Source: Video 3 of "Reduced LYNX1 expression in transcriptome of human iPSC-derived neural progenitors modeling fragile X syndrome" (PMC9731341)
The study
The authors compare neural progenitors made from induced pluripotent stem cells of male donors with fragile X syndrome (FXS, lacking the protein FMRP) and of control males. They also test a neutralizing antibody against tissue plasminogen activator (tPA), 200 ng/ml, added after plating.

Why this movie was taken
It is one of a set of clips of untreated and antibody-treated neurospheres (free-floating clusters of progenitors) from control line HEL11.4 and FXS lines HEL70.3 and HEL100.1. The file has no descriptive caption or label, so its line and treatment are uncertain; file order may suggest HEL70.3 without antibody. Neurospheres were plated in 6-well plates in medium without mitogens, which allows attachment and differentiation. Single-panel phase contrast, no dyes or fluorescent markers. Recording began 2.5 h after plating and covered about a day; the clip has 56 frames, with no printed clock or scale bar, and the frame interval is not given.

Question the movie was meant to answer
How do the shape and size of the neurosphere and the cell processes at its edge behave over time after plating?

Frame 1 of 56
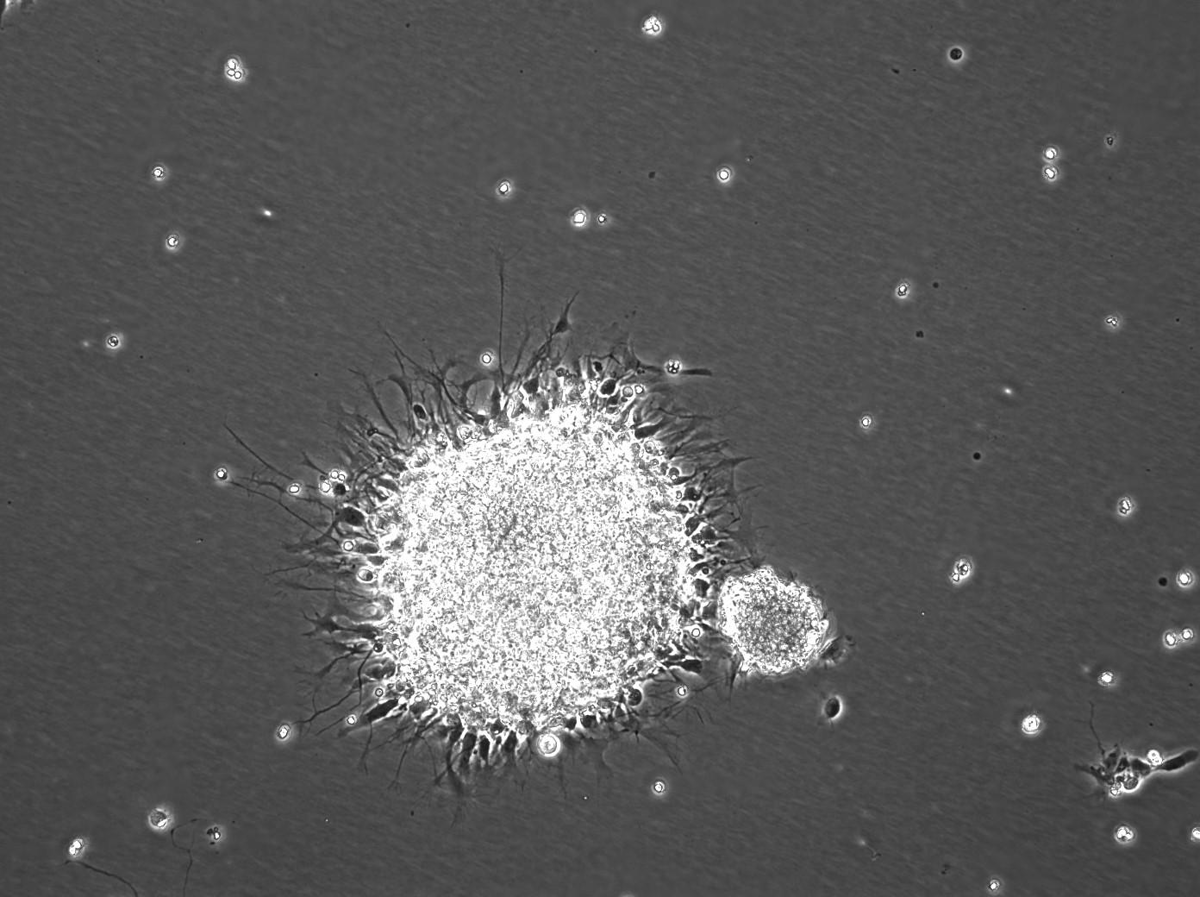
The larger neurosphere has already attached and begun turning from a floating ball of progenitors into a radially spreading culture, only about 2.5 h after plating. Its core is still many cells thick, scattering light so strongly in phase contrast that single cells inside cannot be resolved. Around almost the whole rim, flattened, darker cell bodies sit at the edge and send tapered, sometimes branched processes outward, a few far longer than the rest. Most cell bodies remain against the sphere, so process extension is ahead of migration.

In cultures like this, mitogen withdrawal favours differentiation. Radial glia-like progenitors extend processes by actin-driven protrusion and adhesion, and young neurons often migrate out along them. FMRP normally binds and regulates translation of many mRNAs, including ones for cytoskeletal and synaptic proteins. tPA converts plasminogen to plasmin, which can remodel matrix, so blocking it could alter outgrowth; this clip's line and treatment are uncertain.

A smaller sphere touches the fringe and has few processes of its own, probably because it is less firmly spread. Scattered single cells are mostly round, possibly unattached or dying, while a small separate clump has already extended processes. What follows should show whether the rim processes lengthen, persist or retract, and whether the core flattens as cells leave.

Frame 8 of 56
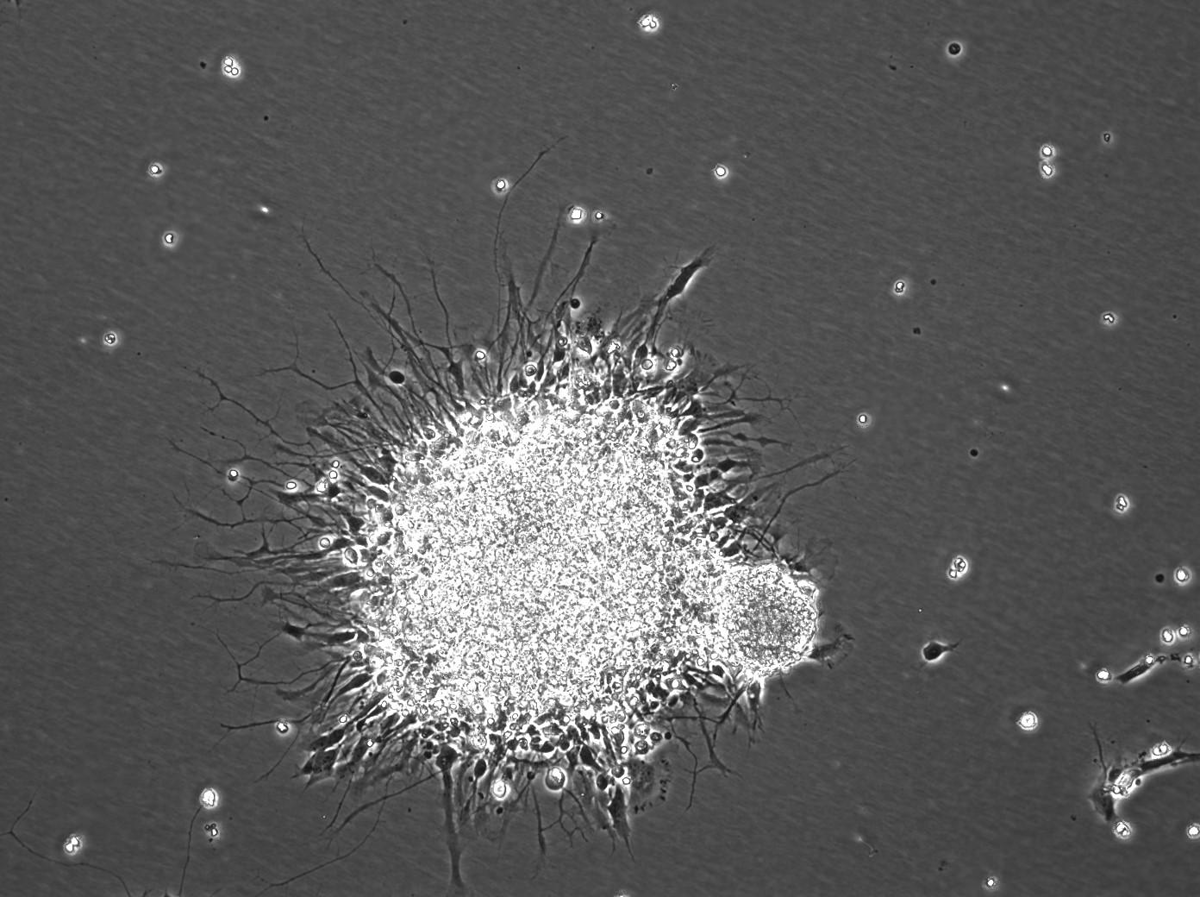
The neurosphere's rim cells are now in rapid outgrowth: processes have lengthened around most of the circumference, most strongly on the sides away from the smaller sphere, and many now fork near their tips. Such extension probably reflects actin-driven exploration at the tip, with microtubules consolidating the shaft behind; neither is visible here.

Cell bodies are starting to follow. The fringe of elongated somata has deepened, and one spindle-shaped cell with a broad leading process has moved out well beyond its neighbours, while the core has broadened only slightly. Most cells therefore still remain in the mass.

Cells have filled the gap to the smaller sphere, joining the two; it has barely shifted, so this looks more like bridging by spreading cells than the sphere being pulled in. Nearby, a lone dark cell has crawled away and extended a process. Most round single cells have stayed in place, so they are probably stuck down but unspread, rather than unattached as I suggested.

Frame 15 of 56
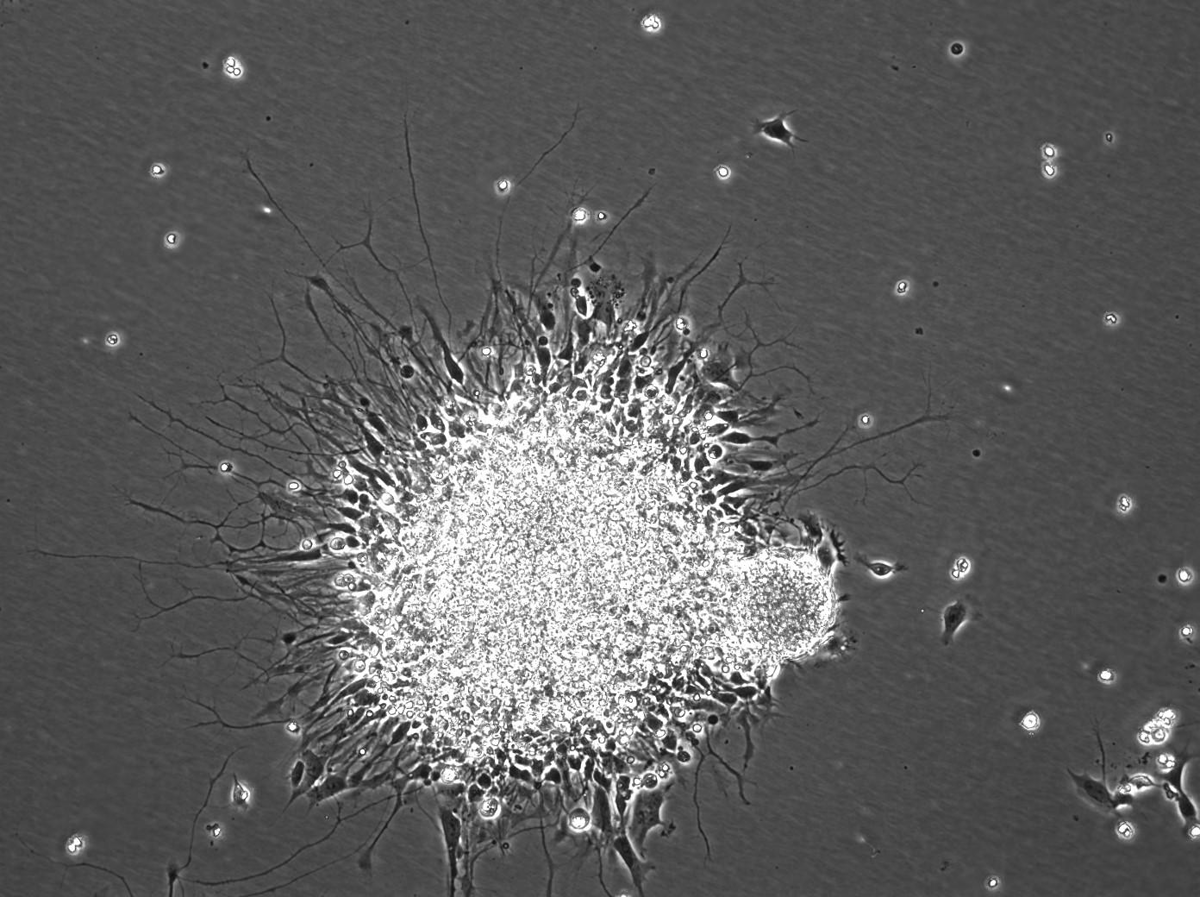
Migration is now catching up with process extension, and some cells are leaving the neurosphere altogether. The spindle-shaped leader first advanced slowly, then moved out quickly while trailing a long, thin tail. It has now released that tail and become a compact cell with several short protrusions. Losing the tail probably required turnover of rear adhesions and actomyosin contraction. It crossed apparently bare substrate, so it did not need a visible process as a guide.

At the rim, more somata have separated from the core and moved outward along their own axes, one far out at a branching process. The longest processes have extended further, while some branches below the smaller sphere have been lost, so outgrowth includes pruning.

The smaller sphere has extended protrusions, and there are now two free cells beside it; one probably came from its edge. A previously round cell has spread, supporting the idea that at least some round cells were viable but unspread.

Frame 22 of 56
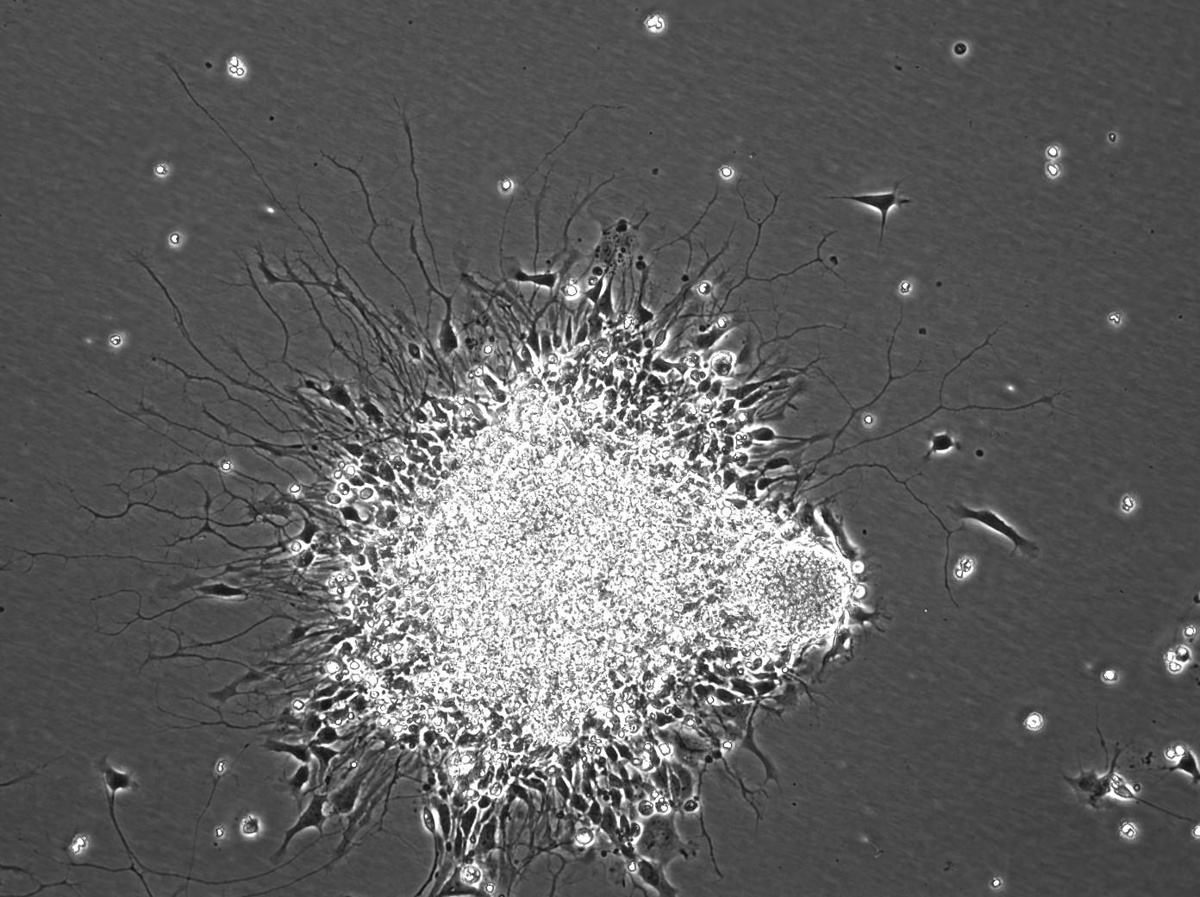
The neurosphere is still sending processes outward, while its rim is loosening into a deeper zone of separate somata. The longest processes on the sides away from the smaller sphere have advanced well past their previous tips, and so has the branched bundle beyond it. Gain therefore still exceeds pruning in these arbors, though some tips have been redrawn. The dense core has not shrunk behind this zone: its margin has edged outward above, so progenitors are probably flowing out of the pile as it flattens.

A soma far below the sphere came in at the field edge, so its origin is uncertain. It moved slowly along the fringe, then jumped in the last step, trailing a thin process; that jump ran alongside the sphere and slightly toward it, so it was not dispersal. The uneven advance probably reflects leading-side traction and rear contraction.

The detached leader reshapes repeatedly and has turned sideways, so its migration is not simply radial. The two free cells have moved into the territory of the branched processes, alternating compact and elongated forms; contact guidance is possible but unproven.

The smaller sphere remains compact. Despite a broader cellular bridge it has shifted about a fifth of its diameter outward and round the rim, so the bridge is not drawing it inward.

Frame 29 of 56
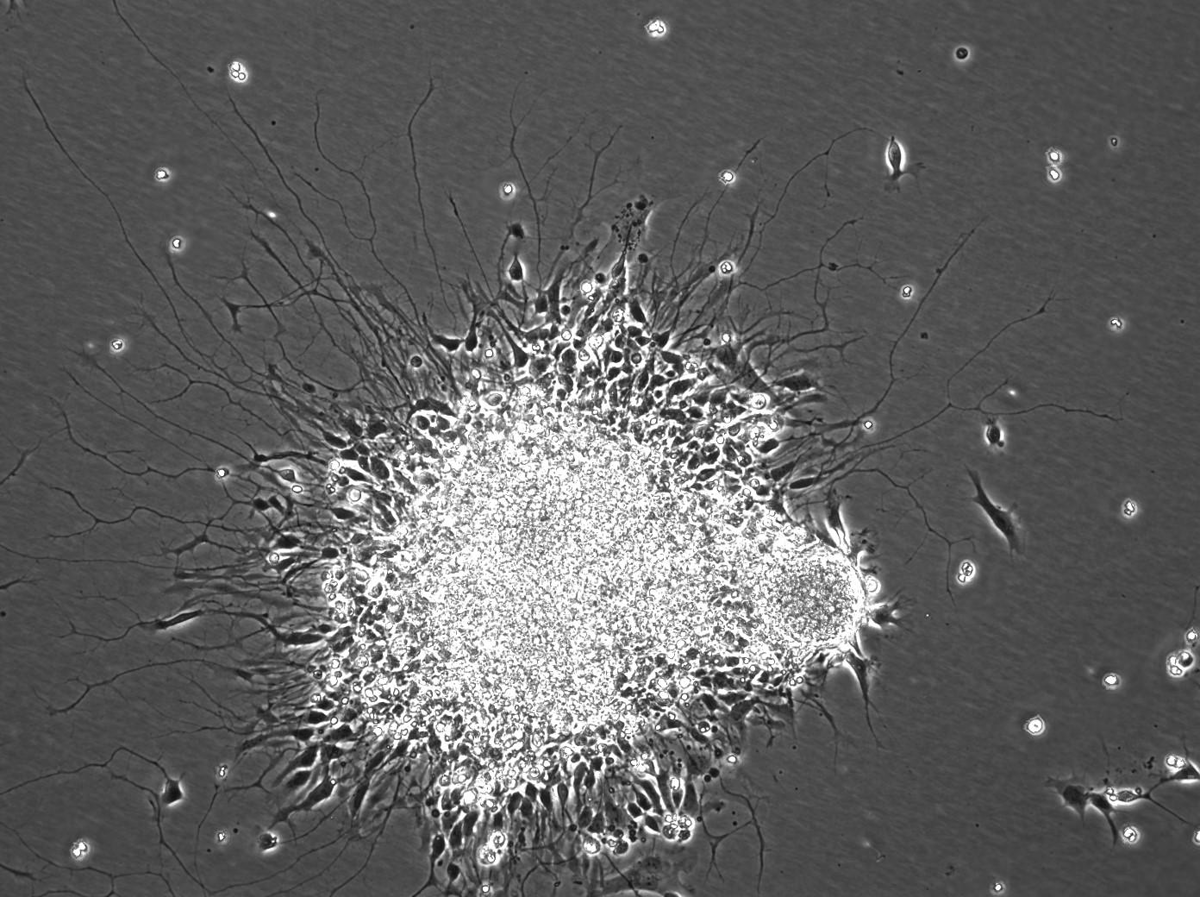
The neurosphere's outgrowth is now outrunning its cell dispersal. The longest processes have extended far past their old tips, one leaving the field, and the branched arbor beyond the smaller sphere has also gained length. Behind them, the zone of separate somata has deepened, especially above the core, opposite the smaller sphere and toward it, while the core itself has changed little in width.

Migration is not uniformly outward: the soma that jumped alongside the sphere below has moved further toward it, then wavered. The detached leader and the two free cells keep reorienting with modest net displacement, which suggests exploration without a stable polarity.

One cell above the rim became compact, then drew out into two swellings in line, joined by a narrow neck. This is probably one migrating cell rather than a division: it never rounded up brightly, and a soma and a forward swelling had already merged into one body earlier in the interval. In migrating mouse interneurons, a cytoplasmic swelling forms ahead of the nucleus and the cell body then moves into it (PMC7642122).

The smaller sphere's free edge now bears stouter protrusions and elongating cells, so its spreading appears delayed rather than absent. Nearby, a broad branched protrusion has been withdrawn, so remodelling continues.

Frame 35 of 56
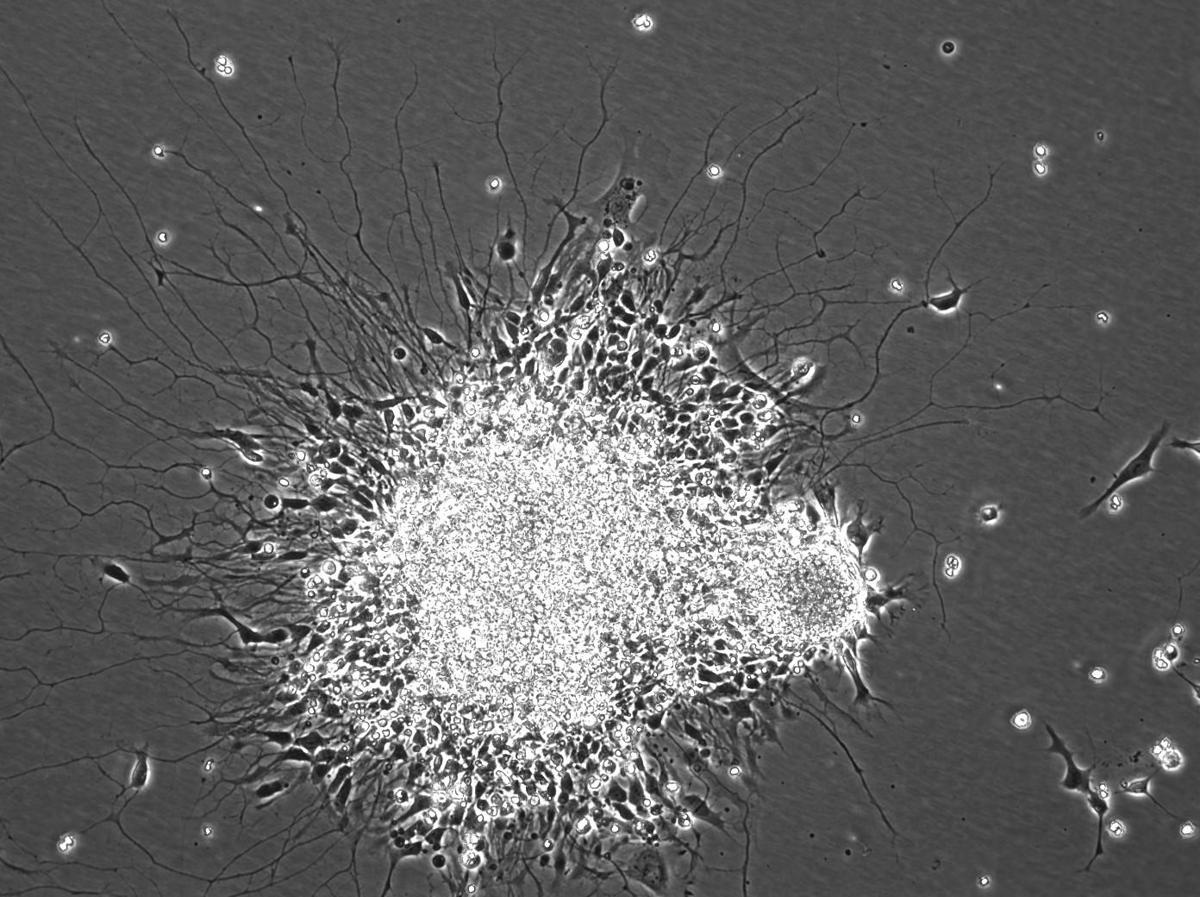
Process outgrowth has become uneven around the neurosphere. Tips above the core have advanced clearly, while the arbor beyond the smaller sphere has gained only locally and its farthest branch has barely moved. A straight process beneath the smaller sphere grew out early in the interval, mostly in one step, so process formation continues alongside stabilisation.

Somata travel in a saltatory, reversible way. One already beyond the fringe opposite the smaller sphere went farther out among the processes in back-and-forth steps. The cell with the two swellings above the rim drew together into one elongated body, then shuttled repeatedly along its axis, as expected for a single cell whose soma moves into its own leading swelling. Alternating traction at opposite ends could explain the reversals, though adhesions and motors are not visible.

The detached leader turned back toward the sphere, then moved sideways onto a long branched process, where contact may be guiding it. One of the two free cells migrated persistently away, spreading before re-elongating; the other rounded up and stayed nearby.

The core has changed little. The smaller sphere remains compact while creeping further outward.

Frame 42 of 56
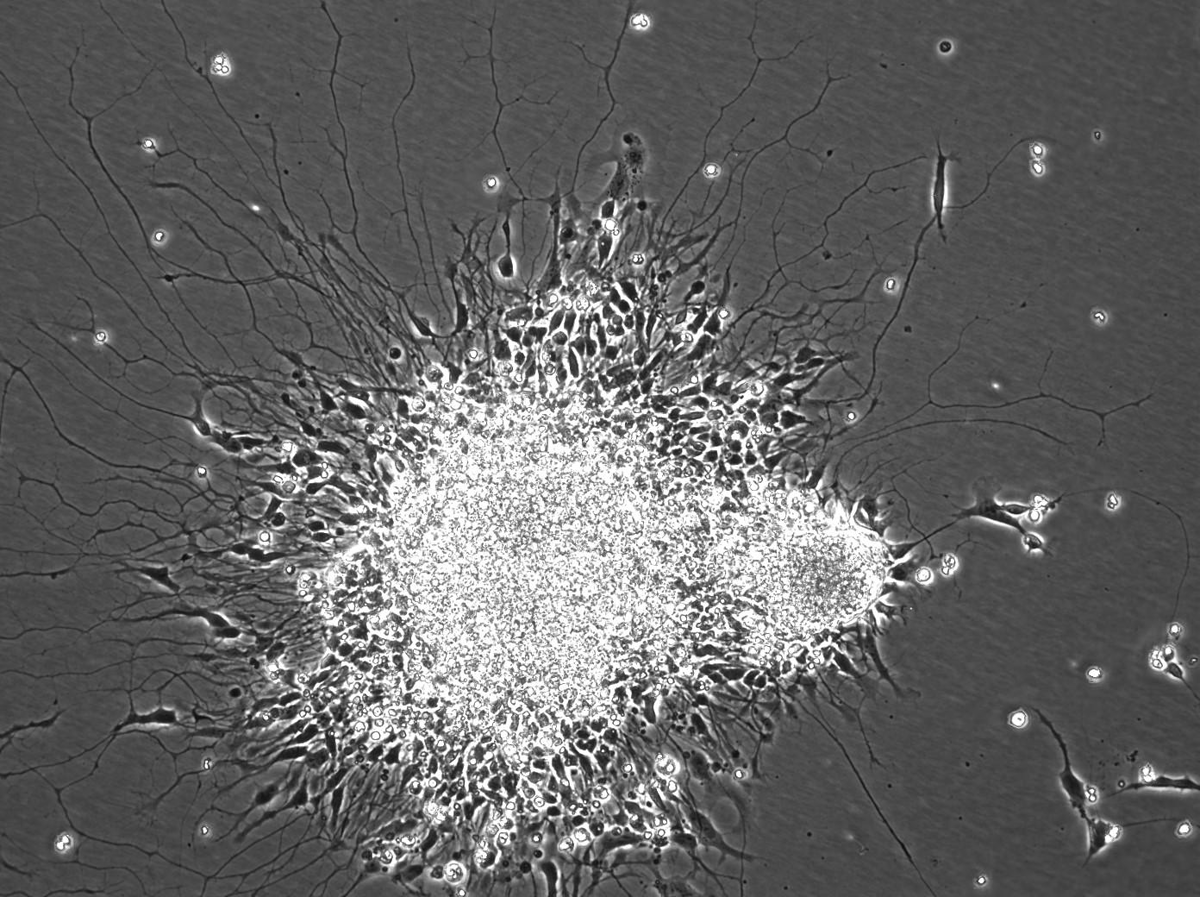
The neurosphere's outgrowth continues, but its smaller neighbour and free cells now contribute most to the remodelling. Along the junction and the smaller sphere's lower margin, dense material has opened into resolvable somata, and that sphere's round outline has become tapered. Delayed spreading is therefore reducing its compactness. The sphere has moved about another fifth of its diameter outward and round the rim, the opposite of being pulled in.

The persistent migrant has reversed. It met a small cluster of bright, round cells coming in from beyond the field, and the cluster then travelled back with it, so the cells are probably adherent and the encounter may have reset its polarity. A slender process now links the migrant to the smaller sphere's edge; which of them made it is unclear. The cell on the branched process first detoured sideways, then moved outward and stretched along it. The process now follows a new course, so the cell may be both guided by it and pulling on it.

Several tips above the core have left the field, and the straight process beneath the smaller sphere has lengthened further. Opposite, two outlying somata have drifted back toward the core, so dispersal remains reversible.

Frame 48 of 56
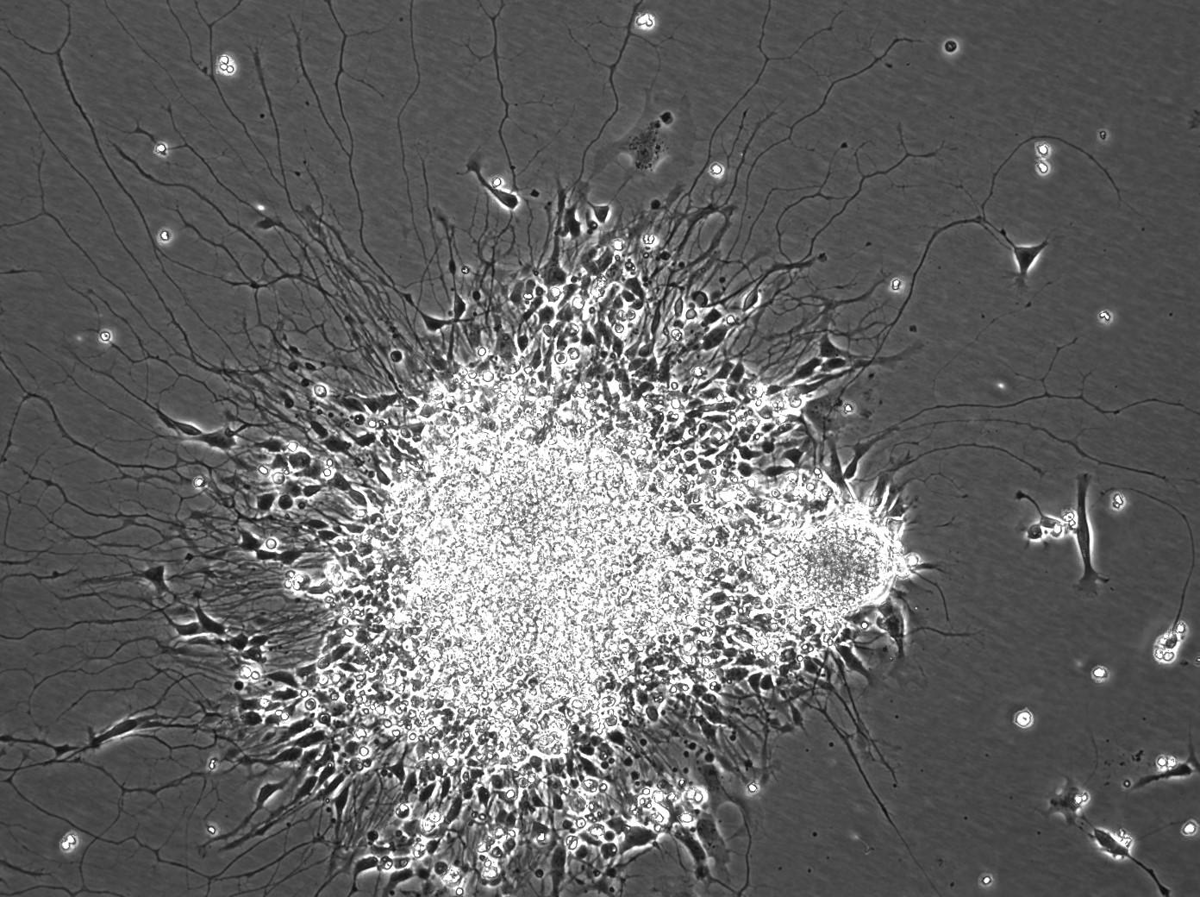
The neurosphere is still gaining process length, but its cell contacts are being made and broken. Beyond the smaller sphere, the arbor that had been only locally active has pushed on: its farthest branch now reaches the field edge, and the arc below it has lengthened. Thin, forked processes have also sprouted from the smaller sphere's free edge, while the straight process beneath has nearly stalled.

The link between the returning migrant and that sphere broke early, so it was a transient contact. The migrant moved away with its cluster of round cells, spread, then re-elongated across its former axis, probably by reassigning its leading edge. Its neighbour approached the sphere, paused, then went back and joined the cluster.

Opposite the smaller sphere, a process-bearing cell coming in from beyond the field met the process of an outlying soma. That soma then slid outward along the joined strand and partly returned, so the contact may have guided it.

The cell on the branched process slid further, then swung off sideways while still tethered. The process bowed toward it, strengthening the case for pulling.

Above the core, the shuttling cell's soma jumped out to where its leading swelling had been, then slowed. The core has barely changed.

